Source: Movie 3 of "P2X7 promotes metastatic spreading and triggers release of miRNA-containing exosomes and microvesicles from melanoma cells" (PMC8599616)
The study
The authors use human melanoma samples, human and mouse melanoma cell lines and mouse models to test what the P2X7 receptor, a cation channel gated by extracellular ATP, does in melanoma growth, spreading and extracellular vesicle biology.

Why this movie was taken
It is one of three live confocal movies, one per cell line; the text assigns this one to B16-F10 mouse melanoma cells. Cells are in a sucrose-based saline and are stimulated with the P2X7 agonist BzATP (500 µM). Red is PKH26GL, a plasma membrane dye; green is quinacrine, used to stain ATP and nucleic acids. Single panel, two colours merged. The methods give images every 30 s for 15–30 min after stimulation; this file has 25 frames, with no printed clock or scale bar, so the exact timing, and whether the first frame precedes the agonist, are unsure.

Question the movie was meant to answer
Does BzATP stimulation affect vesicle release from these cells, and do any vesicles seen carry quinacrine label?

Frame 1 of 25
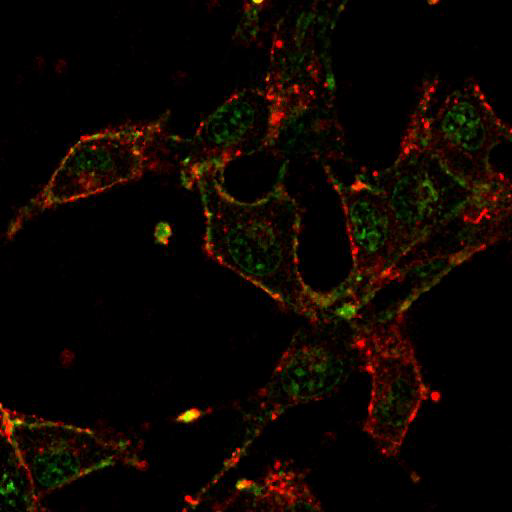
These are adherent B16-F10 mouse melanoma cells, spread and touching through thin processes, and the experiment asks whether opening P2X7 makes them shed membrane and what that membrane carries. P2X7 normally senses high extracellular ATP. When BzATP opens it, Na⁺ and Ca²⁺ enter and K⁺ leaves; in other cells this activates ROCK and acid sphingomyelinase, driving blebbing and microvesicle shedding within minutes (PMC10298639). Sucrose saline, being low in ions, generally strengthens P2X7 responses.

At this point the cells look intact: they keep angular, stretched outlines and oval nuclei, with no large blebs. PKH26 traces the plasma membrane, but unevenly, with beads along the edges and spots inside, probably membrane folds, small vesicles and endocytosed dye. Quinacrine marks nuclei in bright clumps that probably include AT-rich mouse chromocentres, so much of this signal reports DNA rather than ATP. It also lines many cell margins about as brightly as the clumps, and scattered cytoplasmic signal could include acidic, ATP-storing lysosomes, which quinacrine labels in other cells (PMC4750035).

Some membrane already lies apart from the cell bodies. A round PKH26 particle sits against one cell's edge, and a few larger bodies between cells carry both labels. These could be earlier shed fragments, debris or out-of-plane processes; because agonist timing is unsure, they cannot be credited to BzATP.

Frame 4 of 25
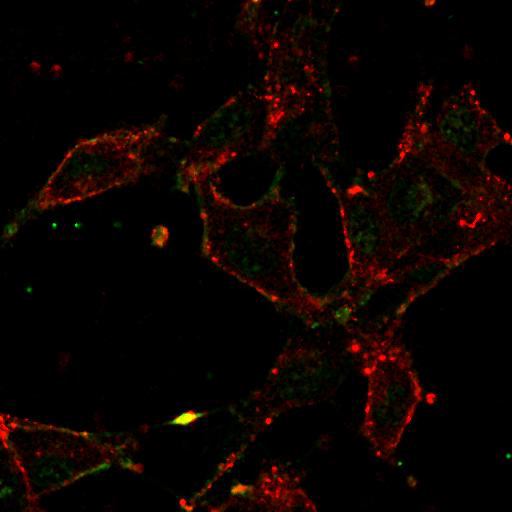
The cells stay intact through three nearly steady frames, then abruptly lose much of their quinacrine signal at the fourth: most nuclei drop by about half or more, and marked cell margins dim too, while PKH26 still outlines the membranes and the cells keep their angular shapes. Such a synchronous step looks more like a change in the bath, perhaps BzATP solution diluting, displacing or quenching loosely bound dye, than ATP secretion by individual cells, because DNA-bound signal falls as well. That would make the first frames a baseline; the same quinacrine collapse near the start of the study's two companion movies supports this, though none marks the addition. Focus explains little of it, since PKH26 particles on the glass are almost as faint as in the first frame, when chromatin was bright. The round dual-labelled body also loses half its quinacrine but none of its PKH26, whereas the spindle-shaped one keeps its quinacrine, so the loss is not uniform.

A dozen or so quinacrine-bright dots, mostly without obvious PKH26, now lie in the cell-free space, where two or three bright objects were seen before. They could be released cargo or dye aggregates carried in with added solution, and none was seen leaving a cell. No clear blebbing accompanies them, and the PKH26 particle beside the lower cell was already there, so agonist-driven shedding is not yet shown.

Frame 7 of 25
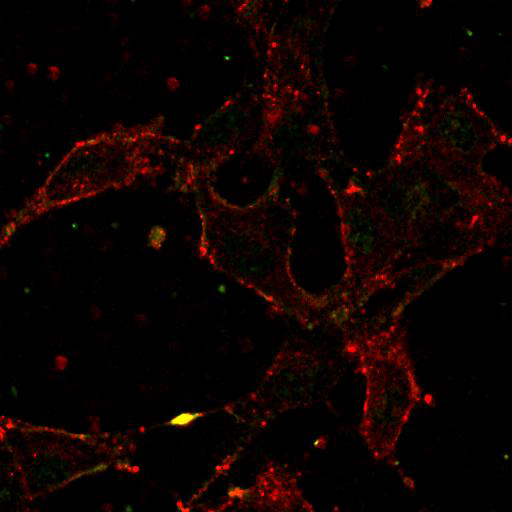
The melanoma cells still hold their shape and show no clear blebbing, but many more PKH26 particles now surround them. Most appear together at the fifth frame, even far from any cell, and then largely stay put while dimming, so they are probably resting on the glass. Several were already faintly visible, and thin basal processes sharpen as nuclei dim a little further. The confocal plane has therefore probably moved toward the substrate, so this jump cannot be counted as release. Because it comes one frame after the main quinacrine loss, it adds to the nuclear dimming but does not account for the first drop.

A better release candidate is a quinacrine dot that appears beside the central cell at the sixth frame, next to a separate PKH26 particle, while a similar dot lies farther along and outside the edge one frame later. It could be cargo leaving or debris drifting past; no budding was caught. A PKH26 particle between the lower cells gains an adjoining quinacrine spot, perhaps through attachment. The bright spindle-shaped body sits on a thin intercellular process, so it is probably a swelling rather than a shed fragment.

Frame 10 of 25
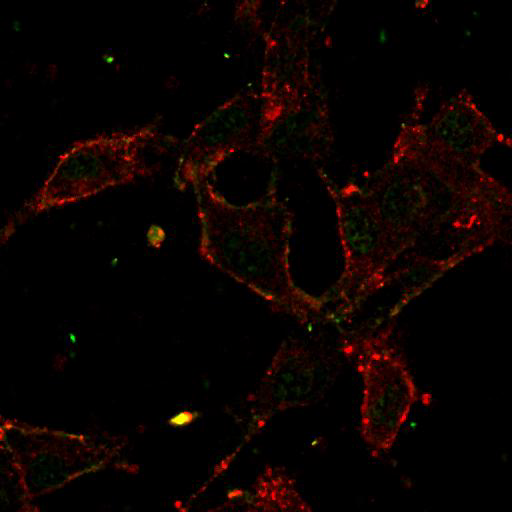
The melanoma cells remain spread and joined, with no clear blebbing, and nothing is seen to bud off. Chromatin clumps partly return in many nuclei, as resting PKH26 particles and the thin process carrying the bright spindle-shaped body fade together. The confocal plane is therefore probably rising back into the cells, so the particle loss is not uptake. By the tenth frame particles on the glass are about as faint as in the first, yet most nuclei still have only about a third to a half of their starting quinacrine. A real loss of quinacrine signal, by washout, displacement or quenching, therefore probably persists beneath the focus change; being strongest in DNA, it is poor evidence for ATP secretion.

Quinacrine dots in the cell-free space mostly change place between frames, as drifting particles would, though a few stay put. The release candidate below the central cell holds its place and fades through the eighth and ninth frames, so it probably settled there rather than moving on; its origin is still unknown. At that cell's lower tip, a faint quinacrine spot brightens in place by the ninth frame and stays: perhaps a local cargo store, an adhering particle or a focus effect. A new dot beside the lower right-hand cell appears only in the tenth, too briefly to call release.

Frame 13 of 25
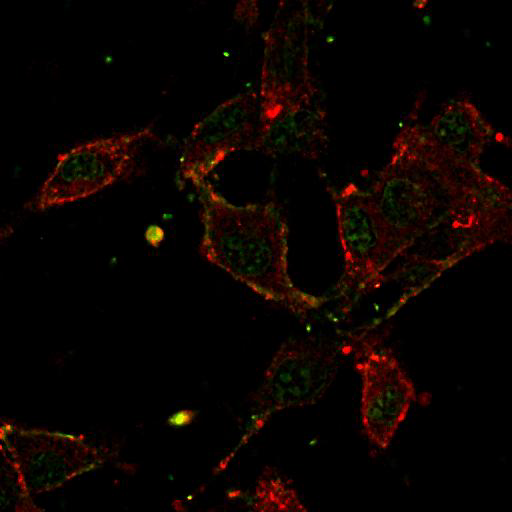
The melanoma cells still show no clear blebbing, and no vesicle is caught budding, but small quinacrine spots are becoming more noticeable at cell edges and contacts. One brightens at the left corner of the upper central cell from the eleventh frame. Others sharpen where the central and right-hand cells meet, and the spot at the central cell's lower tip persists. Because these spots hold nearly still, they are more likely cargo stores in thin processes or particles stuck to the membrane than vesicles moving away. Some also seem to carry PKH26, though at this size overlap cannot prove a shared membrane.

Chromatin clumps regain further contrast while the thin lower process fades, supporting a rising focal plane, which could also bring edge spots into view. A quinacrine dot appears beside the round dual-labelled body in the twelfth frame and has shifted by the next, as a drifting particle would. The dot beside the lower cell has gone by the eleventh, so it gives no support for release.

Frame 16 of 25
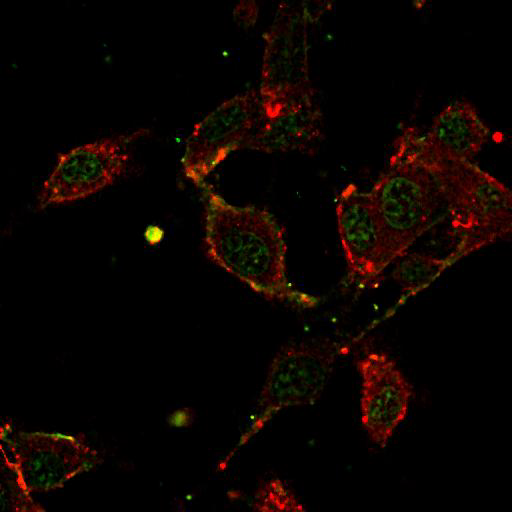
The melanoma cells keep intact nuclei and membranes, and still no bleb or budding vesicle is caught, but in this plane they are pulling into more compact outlines. Chromatin sharpens further, most clearly in the large right-hand cell, while outlines narrow by roughly a tenth in several cells, the left-hand cell's long tails fade, and a thin arm that had joined the upper and central cells disappears. Early retraction could do this, but the spindle-shaped body and a PKH26 particle beside the lower right-hand cell also fade, so a continued rise of the focal plane explains much of it. That particle's loss is therefore not good evidence of uptake.

Two quinacrine spots strengthen gradually and hold position: one in the notch above the central cell's lower process, the other on the lower cell's trailing process. This suggests attached particles or local stores, possibly acidic vesicles, rather than cargo escaping. Dots between the central and lower cells also barely move as nearby membrane fades, so they are probably tethered to thin processes or stuck nearby. New dots beside the upper central and right-hand cells appear only in the latest frame, too briefly to trace their origin.

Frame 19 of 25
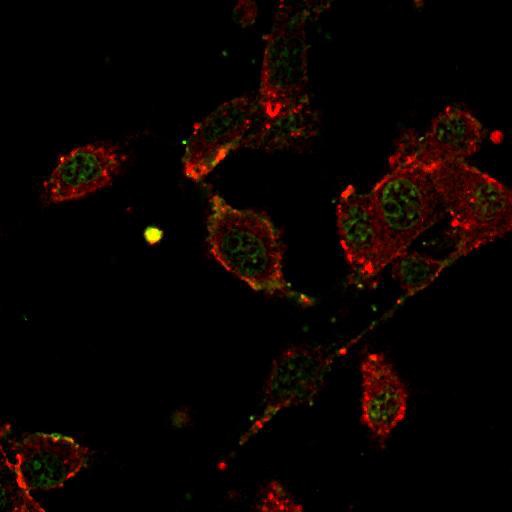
The melanoma cells still keep intact nuclei and membranes, with no clear bleb or budding vesicle, but they visibly separate: the remaining bridge between the upper central and central cells thins to a faint trace over these three frames, and the left-hand and lower right-hand outlines shrink again by over a tenth. The lower cell's trailing process fades near its tip, leaving its PKH26 bead in place but apparently detached. Retraction could explain all of this, but resting dots and other thin processes also fade while chromatin stays sharp, so a rising focal plane contributes and the two cannot be separated here. The same rise may reveal quinacrine dots in the gap within the right-hand cluster.

The one traceable dot argues against release. The quinacrine dot seen just outside the upper central cell is gone by the seventeenth frame, when a similar dot appears on that cell's edge and stays. If it is the same particle, it was landing on the membrane. The dot beside the right-hand cell also holds still and dims, so it is probably attached. The two spots that had strengthened now weaken in place, giving no evidence of exocytosis. Several dots seen near the lower cells only in the eighteenth frame were probably drifting.

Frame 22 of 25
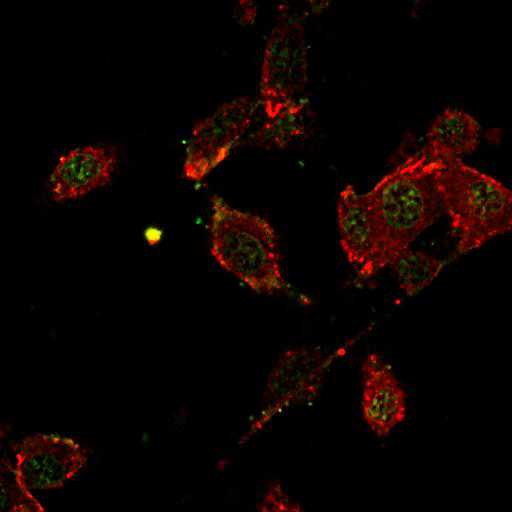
The melanoma cells keep intact nuclei, with no clear bleb or budding vesicle, while the gap between the upper central and central cells opens fully and free particles keep moving around them. In the twentieth frame, several PKH26 particles without obvious quinacrine appear in open space between the left-hand cells, then vanish by the next. They are probably floating membrane or dye aggregates of unknown origin. A quinacrine spot appears in the gap where those two cells had touched in the twenty-first frame and stays, suggesting attachment or a local store. Along the lower cell's margin, a few small spots carrying both labels brighten and hold still; they could be loaded vesicles at the membrane or particles stuck to it, but none leaves. A dot drifting beside the central cell is new only in the latest frame, so it cannot be traced to release. The dot on the upper central cell's edge persists, which fits landing.

The large right-hand cell gains brighter PKH26 streaks along its upper border, possibly ruffles or folded contacts. However, thin margins, the trailing process's bead and the round particle beside this cluster fade, and more PKH26 overlies the nuclei. A plane rising toward the upper membrane explains these together better than membrane remodelling alone.

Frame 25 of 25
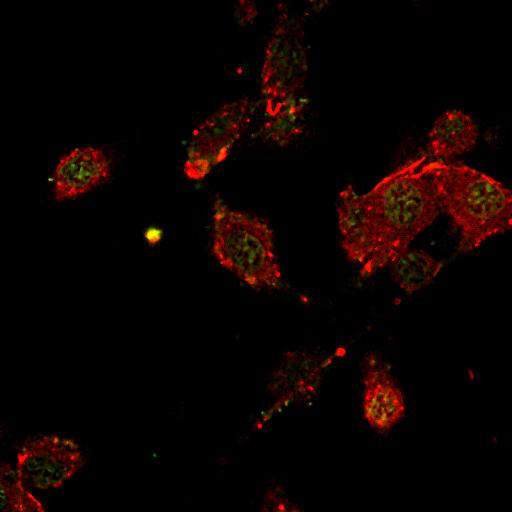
The melanoma cells finish the movie with intact nuclei and no vesicle caught budding. The right-hand cluster stays joined, but the left-hand, central and lower right-hand cells now appear as compact, separate bodies in this plane. The nearest to a bleb is at the upper central cell's lower end, where a PKH26-rich band resolves into two rounded bulges. This could be local blebbing or folded membrane met by a higher plane; thin processes still fade as PKH26 spreads over the lower right cell's nucleus. The PKH26 bead on the lower cell's upper process stays bright while the process fades, so it probably bulges above the substrate, still attached. The dual-labelled spots on that cell's margin also hold their places.

A PKH26 spot strengthens on the upper central cell's edge by the twenty-fourth frame and stays, perhaps adhering. At the left-hand cell, a quinacrine spot holds still from the twenty-third frame as the visible margin recedes, so its outside position is not release. Other PKH26 particles appear abruptly or shift in open space. Particles of both kinds therefore surround these cells, but none is traced to secretion, and the movie alone cannot show that BzATP increased release.

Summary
P2X7 opens when high ATP, or here BzATP, binds it. In other cells, the resulting ion fluxes and ROCK signalling can drive blebbing and vesicle shedding within minutes (PMC10298639). These B16-F10 cells begin spread and joined by processes, with PKH26 on membranes and quinacrine in chromatin and along cell margins. At 30 s per frame, if that holds, the movie spans about 12 min.

Quinacrine drops at frame 4 (about 1.5 min), by half or more in most nuclei. The confocal plane then lowers at frame 5, revealing PKH26 particles on the glass, and rises again. At frame 10 (4.5 min), with those particles as faint as in frame 1, most nuclei still have only about a third to a half of their starting signal. The loss is therefore largely real, probably a bath effect on the dye at agonist addition rather than ATP secretion. From frame 13 to 25 (6–12 min), thin margins, processes and contacts disappear and visible cell outlines become compact. A rising plane contributes, but retraction may too. By frame 25, PKH26 overlies nuclei, and one cell shows two rounded, membrane-rich bulges. Nuclei remain intact, and no vesicle is caught leaving a cell.

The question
This movie answers it only partly. Membrane particles are present, and some carry quinacrine: two large dual-labelled bodies were there in frame 1, a PKH26 particle gains an adjoining quinacrine spot by frame 7, and dual-labelled spots line one cell's margin from frame 21. Small quinacrine dots that stay put mostly show some PKH26 as well, whereas drifting ones mostly do not.

Whether BzATP affects release is not shown. Free quinacrine-bright objects rise from two or three to about a dozen in the same frame as the quinacrine drop, so they may have come in with added solution, and numbers fall again by the end. The PKH26 increase at frame 5 is a focus change. Both companion movies, of other cell lines, begin with the same quinacrine collapse but later fill with PKH26 and quinacrine particles; nothing comparable appears here, although a rising plane could leave settled vesicles out of view. There is no marked agonist time, unstimulated control or antagonist, and quinacrine does not distinguish ATP from nucleic acid.

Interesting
First, the cells may retract during stimulation. Nuclei are sharp in frames 1, 13 and 19, yet the thin arm between the upper and central cells is lost by frame 16, the bridge between the upper central and central cells is almost gone by frame 19, and the right-hand cluster opens gaps. P2X7-driven cytoskeletal contraction or the low-salt bath could do this. Confidence is low to moderate; z-stacks with an actin reporter, a P2X7 antagonist and a vehicle control would test it.

Second, apparent single labelling may depend on movement. Drifting quinacrine dots mostly lack clear PKH26, while most resting ones show some. They may be separate vesicle or aggregate populations, or, if the two dyes were imaged in turn, a moving particle could shift between exposures. Colour bleed in the compressed file limits confidence; simultaneous imaging, cell-free dye controls and a genetically encoded membrane marker would help.

Third, the spindle-shaped, dual-labelled body on a thin process in frame 7 may be a cargo-filled swelling or a migrasome-like structure. Its attachment is likely, its identity a guess. It kept its quinacrine when nuclei lost theirs, so it may hold the dye differently, perhaps in a closed acidic store. Tetraspanin-4 labelling, correlative electron microscopy and an ATP sensor could identify it.

